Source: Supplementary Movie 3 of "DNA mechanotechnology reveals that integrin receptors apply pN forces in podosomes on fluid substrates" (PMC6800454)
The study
The authors culture fibroblasts on supported lipid bilayers, fluid membranes on glass, carrying DNA probes tipped with the integrin ligand cRGD. They use the probes to measure or limit integrin forces and study podosomes, adhesive structures with an actin core surrounded by a ring of adhesion proteins.

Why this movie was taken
It is one of a pair comparing tension gauge tethers (TGTs), DNA duplexes that rupture above a set force and so cap the tension per integrin. Here the cap is 56 pN; the companion movie uses 12 pN. The cell is a live, untreated fibroblast (NIH 3T3 according to the methods; not restated for the movie). Left: RICM (reflection interference contrast), showing where the cell lies close to the bilayer. Right: epifluorescence of the Cy3B-labelled tether in the same field; grey level reports local probe density, darker meaning less probe. Actin is not labelled. One image every 30 s, 0 to 24.5 min on the printed clock; the time since plating at t + 0 is not given. Scale bar 5 µm.

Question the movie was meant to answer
How do the cell's contact with the bilayer and the probe distribution beneath it change over time on 56 pN tethers?

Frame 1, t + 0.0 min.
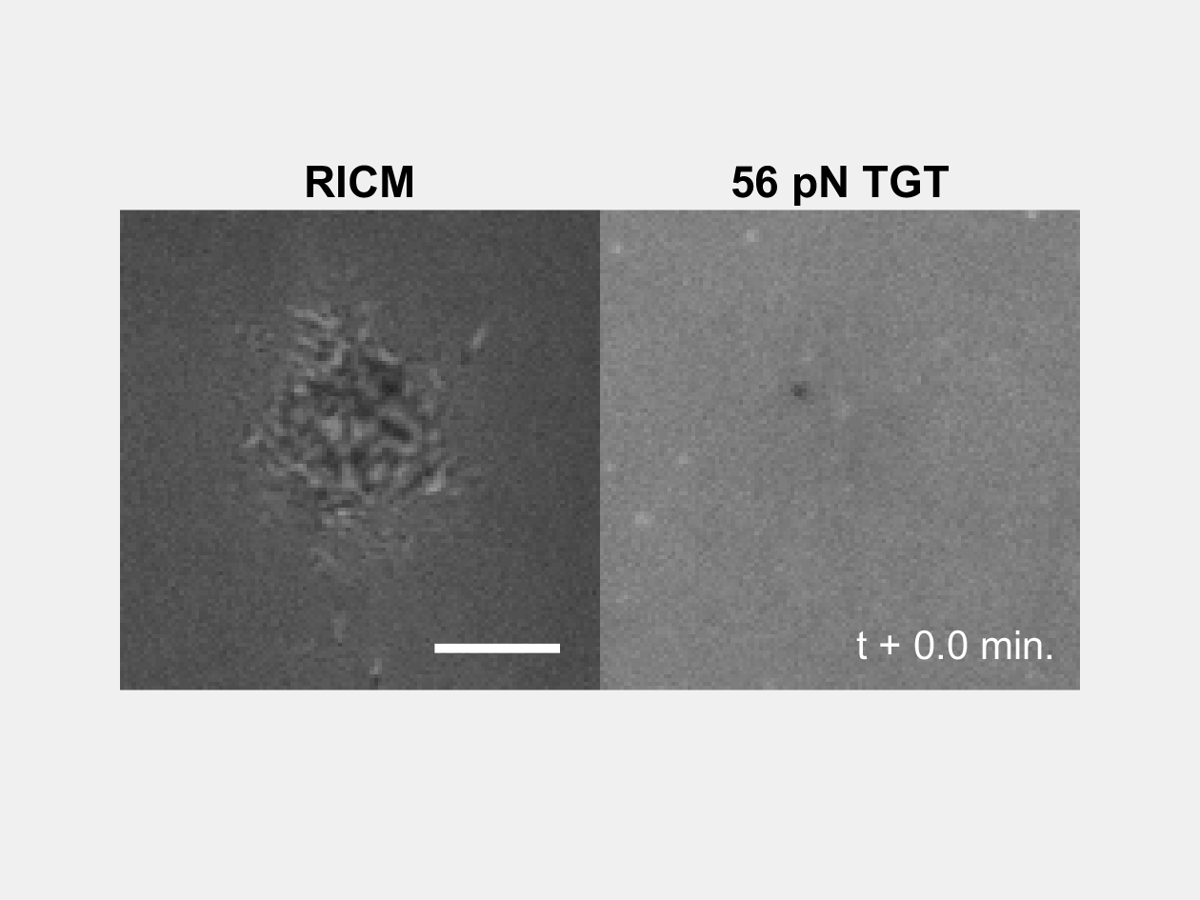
A fibroblast is meeting a surface that can flow. Its integrins bind cRGD on DNA tethers anchored in a fluid lipid bilayer, so actomyosin pulling sideways mostly drags ligand along instead of building the steady traction that supports focal adhesions on glass. In other work, cells on such fluid ligands can assemble podosomes, in which polymerising actin in the core pushes toward the substrate while ring integrins, linked to that core, pull away from it. Here each tether should hold up to a nominal 56 pN before its duplex ruptures, so the movie tests whether integrins can keep enough tension to organise adhesions and rearrange ligand.

At this moment the cell has only a small, uneven contact, roughly 7–10 µm across. Closely apposed membrane patches alternate with raised ones in RICM, and fainter, scattered contacts at the edge are probably ruffles or small protrusions. The tethers remain almost uniform beneath it, so integrins have not yet gathered or removed ligand widely. The exception is one submicron probe-poor spot inside the contact, at a site of close apposition. It may be a nascent podosome core excluding ligand, but local tether rupture or a bilayer defect could look the same, and actin is unlabelled.

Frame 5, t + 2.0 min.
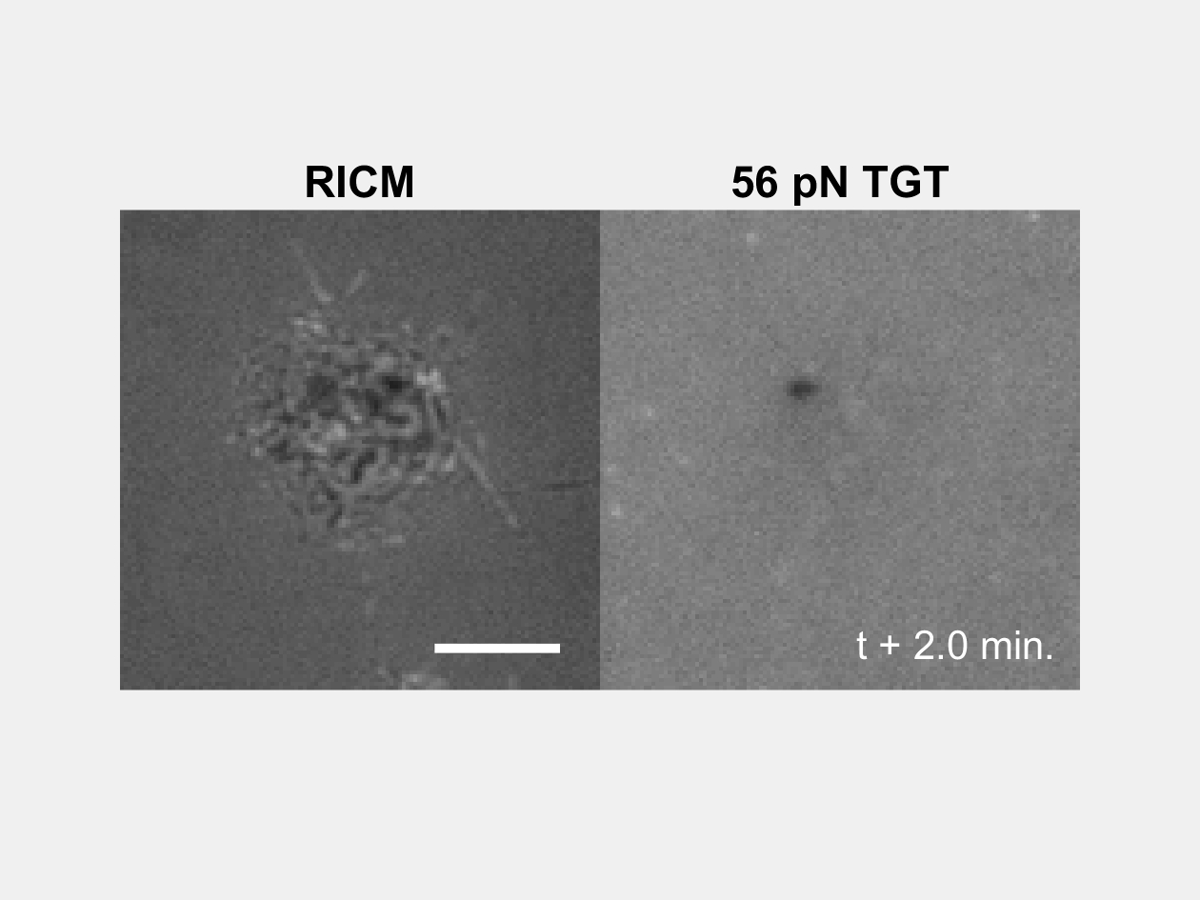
The cell is now enlarging and maintaining a single site of ligand depletion. The probe-poor spot stays in place, deepening and lengthening from about half a micron to just over 1 µm, mostly between 1 and 2 min, beneath a patch of membrane that becomes more uniformly close to the bilayer. Mobile tethers should diffuse back into a gap this small within seconds, so something must keep excluding or removing them. A growing podosome core remains plausible, but no probe-rich ring marks it yet, and continuing tether loss or a spreading bilayer defect is still possible. Proximity alone does not explain it: another persistent close contact nearby shows no comparable depletion.

The overall contact barely spreads. Most apposed patches rearrange from one image to the next, suggesting that few adhesions are stable. The edge sends out thin, straight protrusions, one reaching about 4 µm, probably filopodia exploring the bilayer; no clear probe change follows them.

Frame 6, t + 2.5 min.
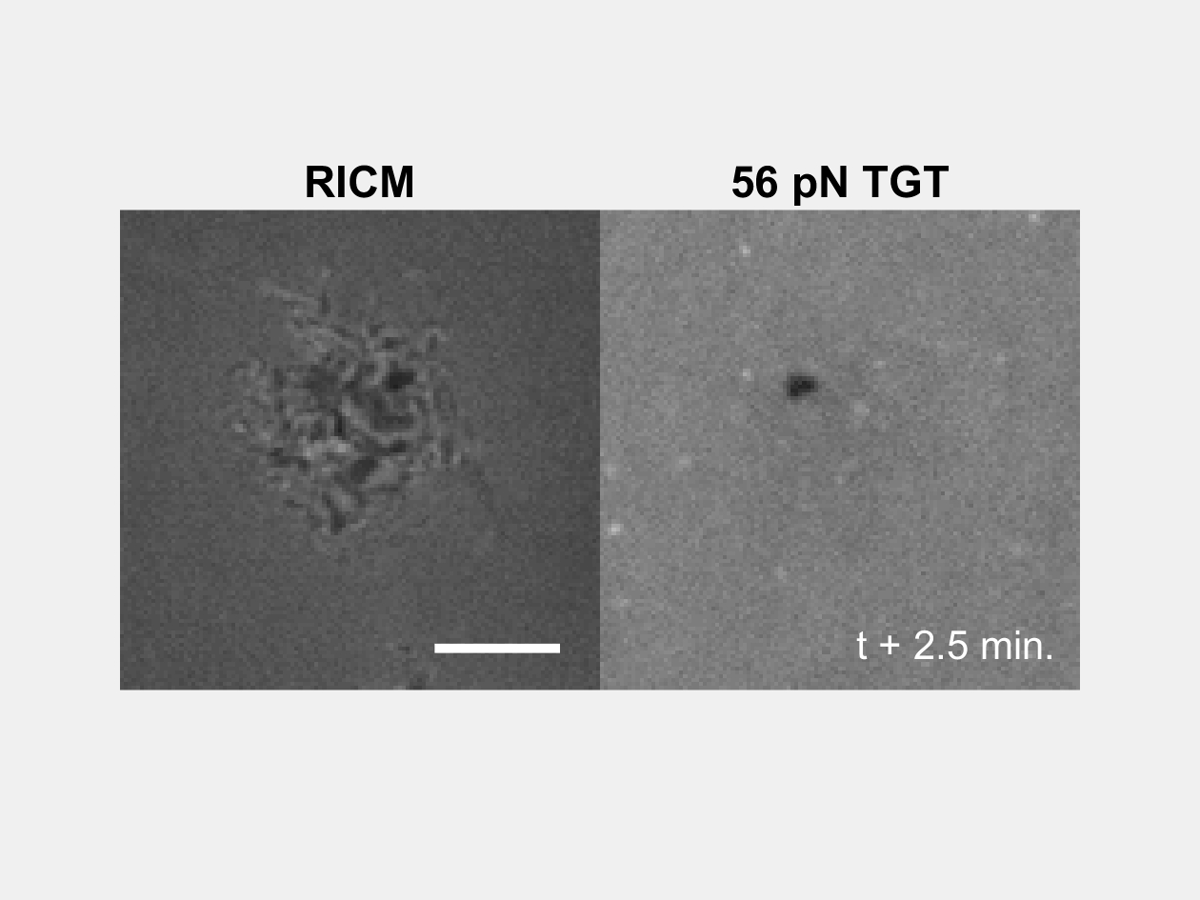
The cell is strengthening its one established site of ligand depletion rather than starting new ones. Over these 30 s the probe-poor spot stays beneath the same closely apposed membrane and becomes darker and broader across its short axis, making a compact patch a little over 1 µm long. Exclusion or loss of tethers there is therefore still outpacing diffusion from the surrounding bilayer. This fits a growing podosome core, but there is still no probe-rich ring to show integrins gathering around it, so rupture or a bilayer defect remains possible. Most bright probe puncta lie outside the cell, but one faint probe-rich patch beneath it, nearly 3 µm from the depleted spot, is now clearer than at 2.0 min; integrins may be starting to cluster mobile ligand there.

Elsewhere the ventral membrane keeps remodelling. Some close contacts look broader, yet the tethers beneath them stay nearly uniform, again separating proximity from ligand depletion. The long protrusion has faded to a trace, having probably retracted or changed height, while the protrusions on the opposite edge have rearranged, consistent with transient exploration rather than firm anchorage.

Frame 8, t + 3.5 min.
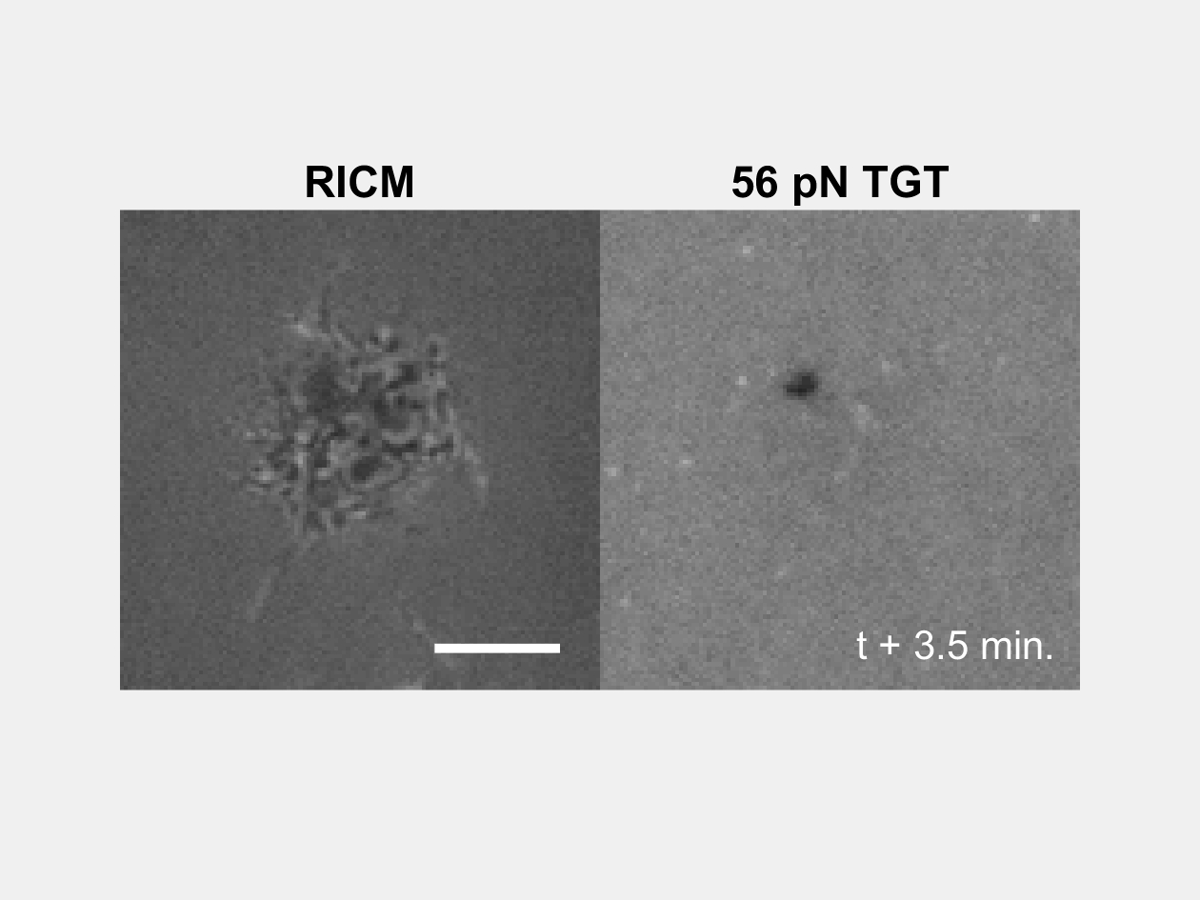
The cell is sustaining its single zone of ligand depletion while gathering tethers elsewhere. Under the membrane next to that zone, the faint probe-rich patch has strengthened and now has a weak tail, making an arc about 3 µm long. Integrins binding mobile cRGD and being drawn together by actin could concentrate tethers this way, but the tail is faint and needs to persist. The arc does not encircle the depleted spot, so it is not a ring around that site.

The probe-poor spot enlarges only slowly now, to about 1.5 µm at its widest. It is rounder and softer-edged, beneath a broader, more even close contact. By contrast, the most tightly apposed neighbouring patch, never depleted, breaks up between 3.0 and 3.5 min, so close contact without depletion need not last. New straight protrusions, probably filopodia, extend 3–4 µm while the main contact hardly spreads.

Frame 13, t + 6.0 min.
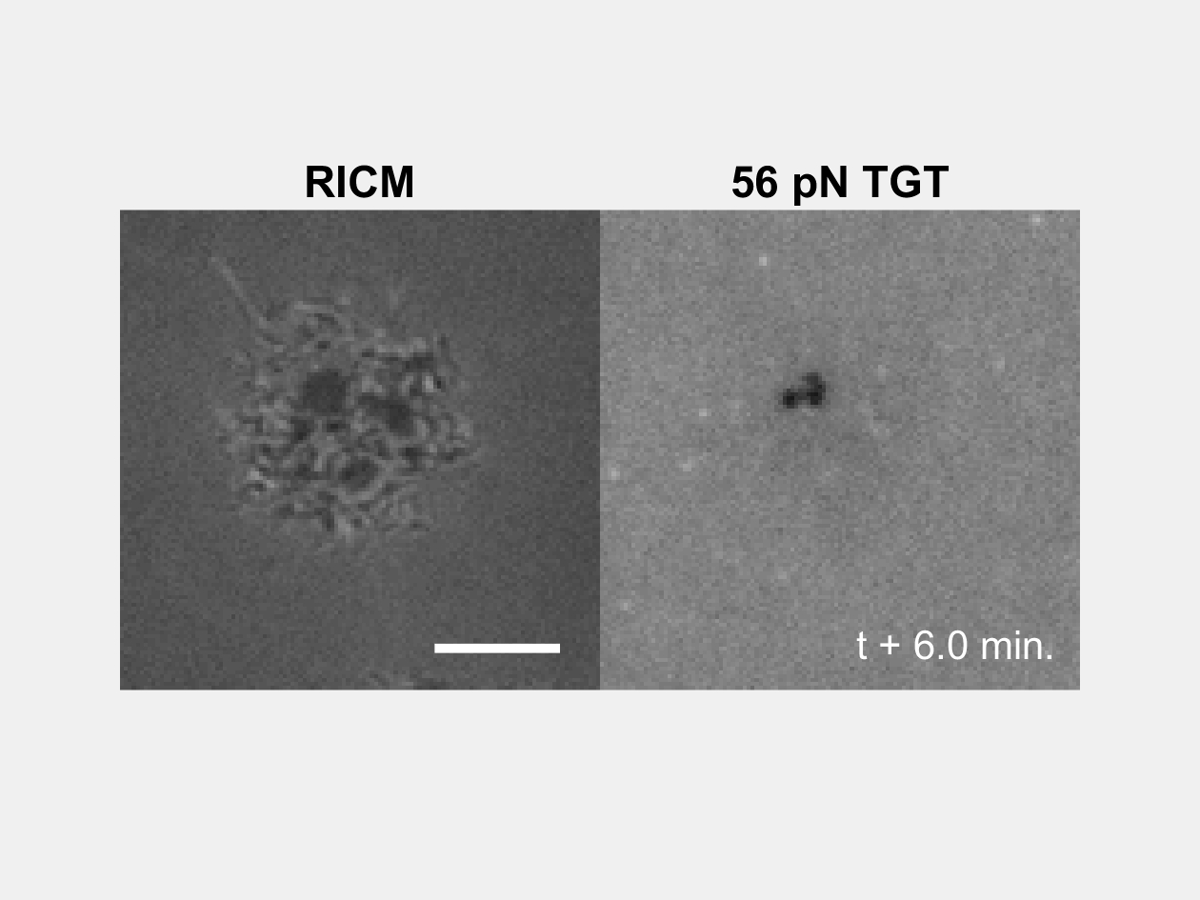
The cell is dividing its one zone of ligand depletion into separate foci while its underside settles into steadier close contacts. The probe-poor spot keeps growing; tethers begin to return inside it by about 4.5 min and it then becomes notched. By 6.0 min it spans nearly 2 µm, with at least two submicron dark foci and less-depleted bilayer between them. Neighbouring podosome cores, each excluding tethers, could produce this, and the lobes fit less easily with one evenly spreading bilayer defect. Patchy rupture remains possible, and no clear probe-rich ring surrounds either focus.

Three broad close contacts now persist for roughly two minutes while the membrane around them keeps remodelling, yet only one overlies depletion, so close contact can also last without clearing ligand. The probe-rich patch beside one undepleted contact stays clear until about 5.5 min and then thins to a faint arc by 6.0 min, so integrin clustering there lasted about 3 min before loosening or rearranging. Thin protrusions still come and go, and the contact area has grown by about a fifth since 3.5 min.

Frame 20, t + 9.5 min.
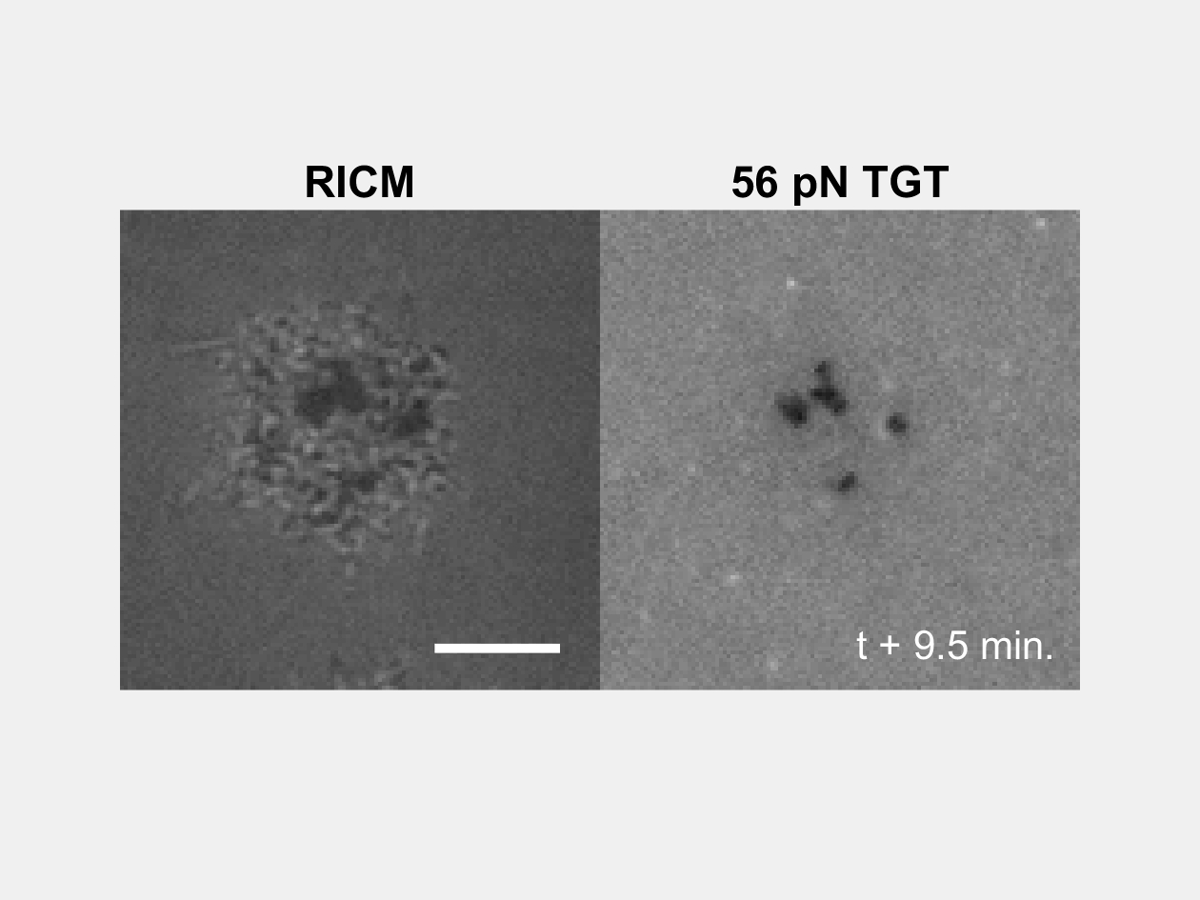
The cell is now turning its other lasting close contacts into sites of ligand depletion, one after the other, as a cell assembling podosomes would. At the second contact, tethers first gather into a faint ring around a tiny, weakly depleted centre at 6.5 min. The centre then darkens into a submicron focus that keeps a partial probe-rich rim. Integrins clustering ligand around an actin core that excludes it would explain this, whereas rupture or a bilayer defect alone would not produce the rim. At the third contact, a faint focus is visible by 8.0 min and deepens by 9.5 min, without a clear ring.

Close apposition thus preceded depletion by minutes at both sites. The ring formed where the probe-rich patch had gathered for several minutes. On other RGD bilayers, fibroblast integrin–RGD clusters open into rings as an actin core polymerises within them (PMC7070051), so the sequence here is probably the same, though actin is unlabelled.

The original zone splits into two foci by 7.0 min, then adds a third lobe, spanning about 3 µm beneath an enlarged, lobed contact. The overall footprint barely grows.

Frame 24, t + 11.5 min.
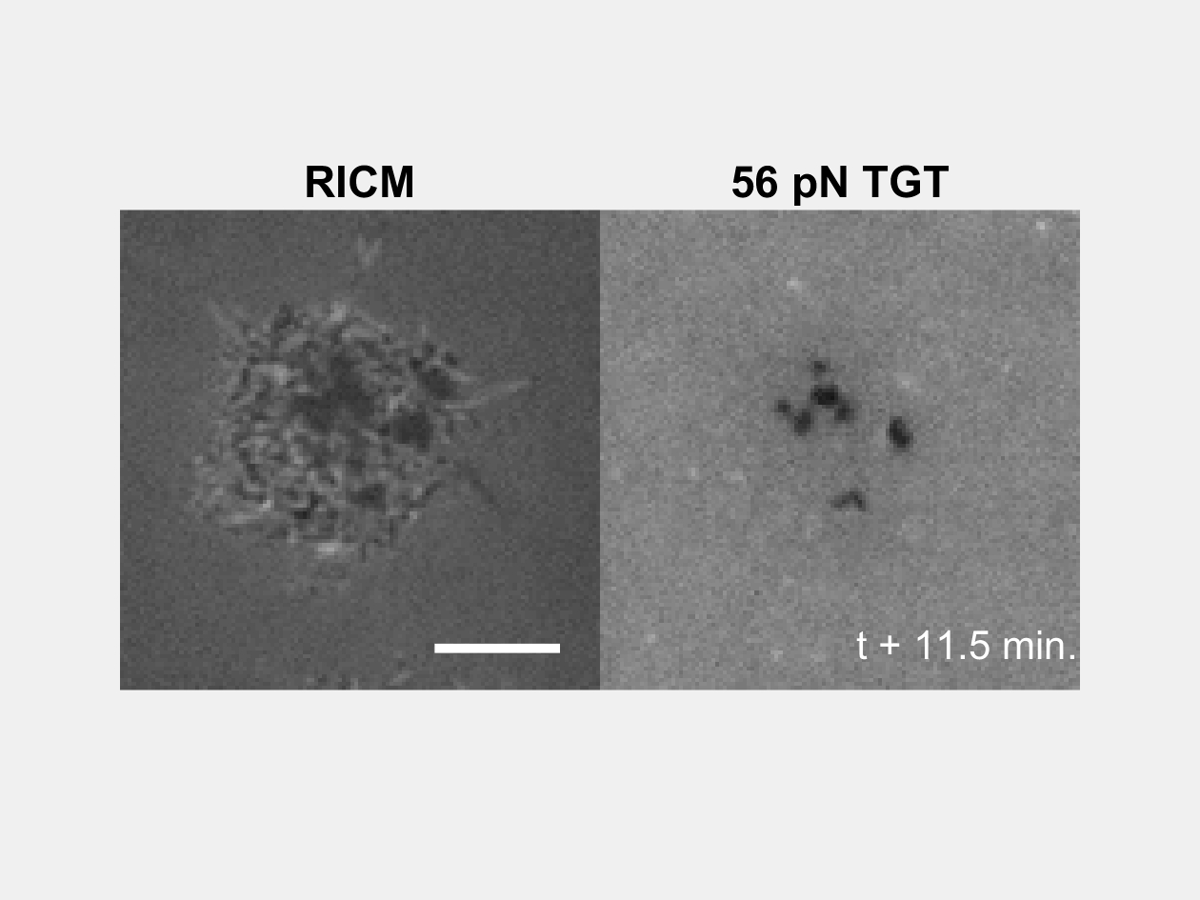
The cell is multiplying and repositioning its depletion sites, much as podosome structures in other cells can divide and move (fission of podosome rosettes, PMC5765046). In the original zone, the compact lobe becomes notched by 10.5 min and is two small foci by 11.0 min, so this zone now holds about five close-set foci. Tethers partly refill the bilayer between them, and the contact above becomes less even.

The second site grows to just over 1 µm long and darkens as its close contact broadens. The third is carried about 0.6 µm toward the cell edge in small steps, ending as a weaker, bent focus that may be starting to divide. Tethers return behind it while the original zone stays put, so the bilayer remains fluid and the cell is probably excluding ligand continuously. A fixed defect or lasting local rupture fits poorly.

Another close contact has consolidated beside the second site without depletion, so it could become the next focus. Thin protrusions lengthen and retract, and the whole contact spreads from roughly 85 to 99 µm² in these two minutes.

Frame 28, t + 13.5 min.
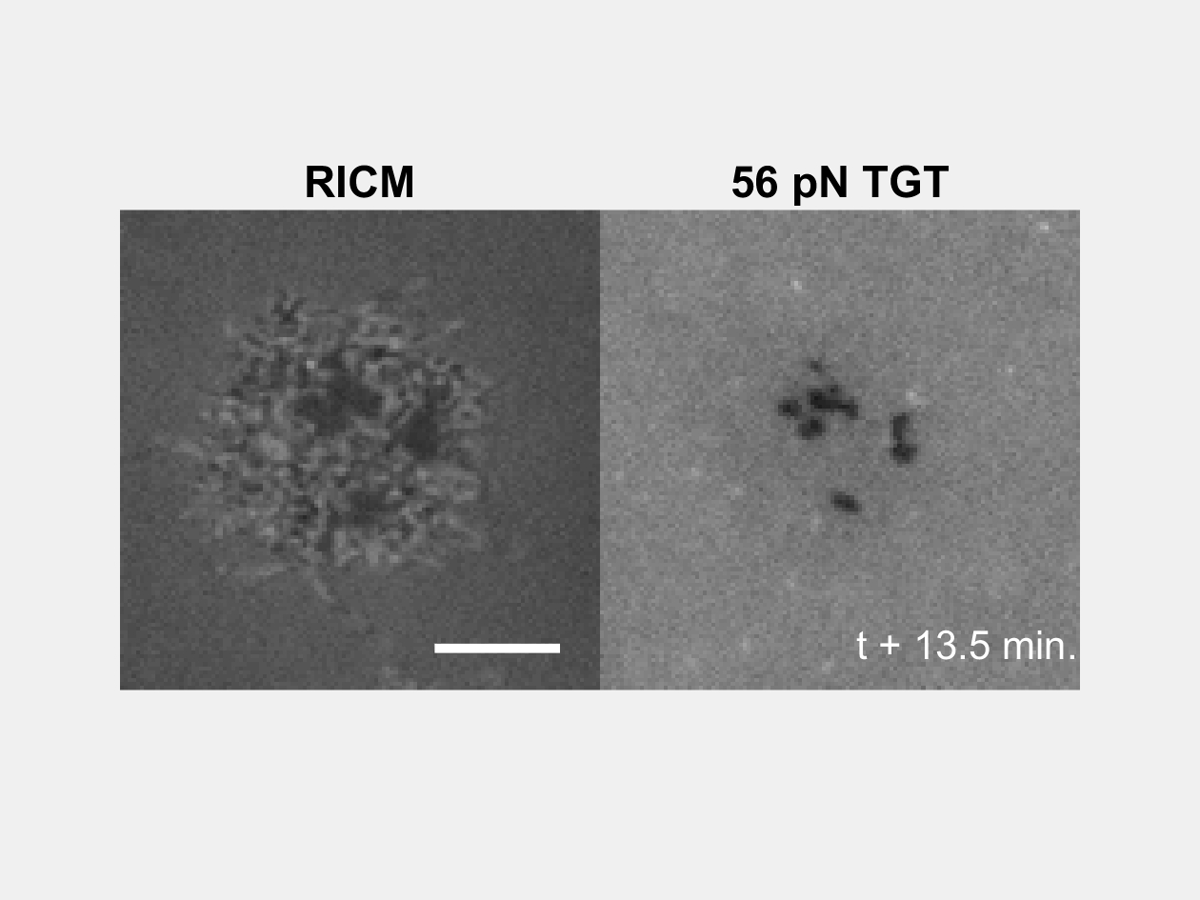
The cell is now splitting its second depletion site, while the third consolidates instead of dividing. The second site lengthens from 12.5 min and by 13.5 min is two joined lobes spanning nearly 2 µm, with its close contact elongating along the same axis. The original zone went through the same stretch-then-notch sequence. Podosome cores dividing, or a new core assembling against an old one, would each explain it, but without labelled actin these cannot be told apart. A small probe-rich patch beside the upper lobe may be ligand held by ring integrins, though it does not encircle the site.

My suggestion that the third site was starting to divide was wrong: its bent focus becomes one darker, compact spot about 1 µm long. The neighbouring contact I proposed as the next focus also broke up by about 12.5–13 min without depleting tethers, so consolidated apposition does not commit the cell to a new site.

In the original zone, two lower foci strengthen while the outlying one thins to a streak, so each focus is gaining or losing ligand separately.

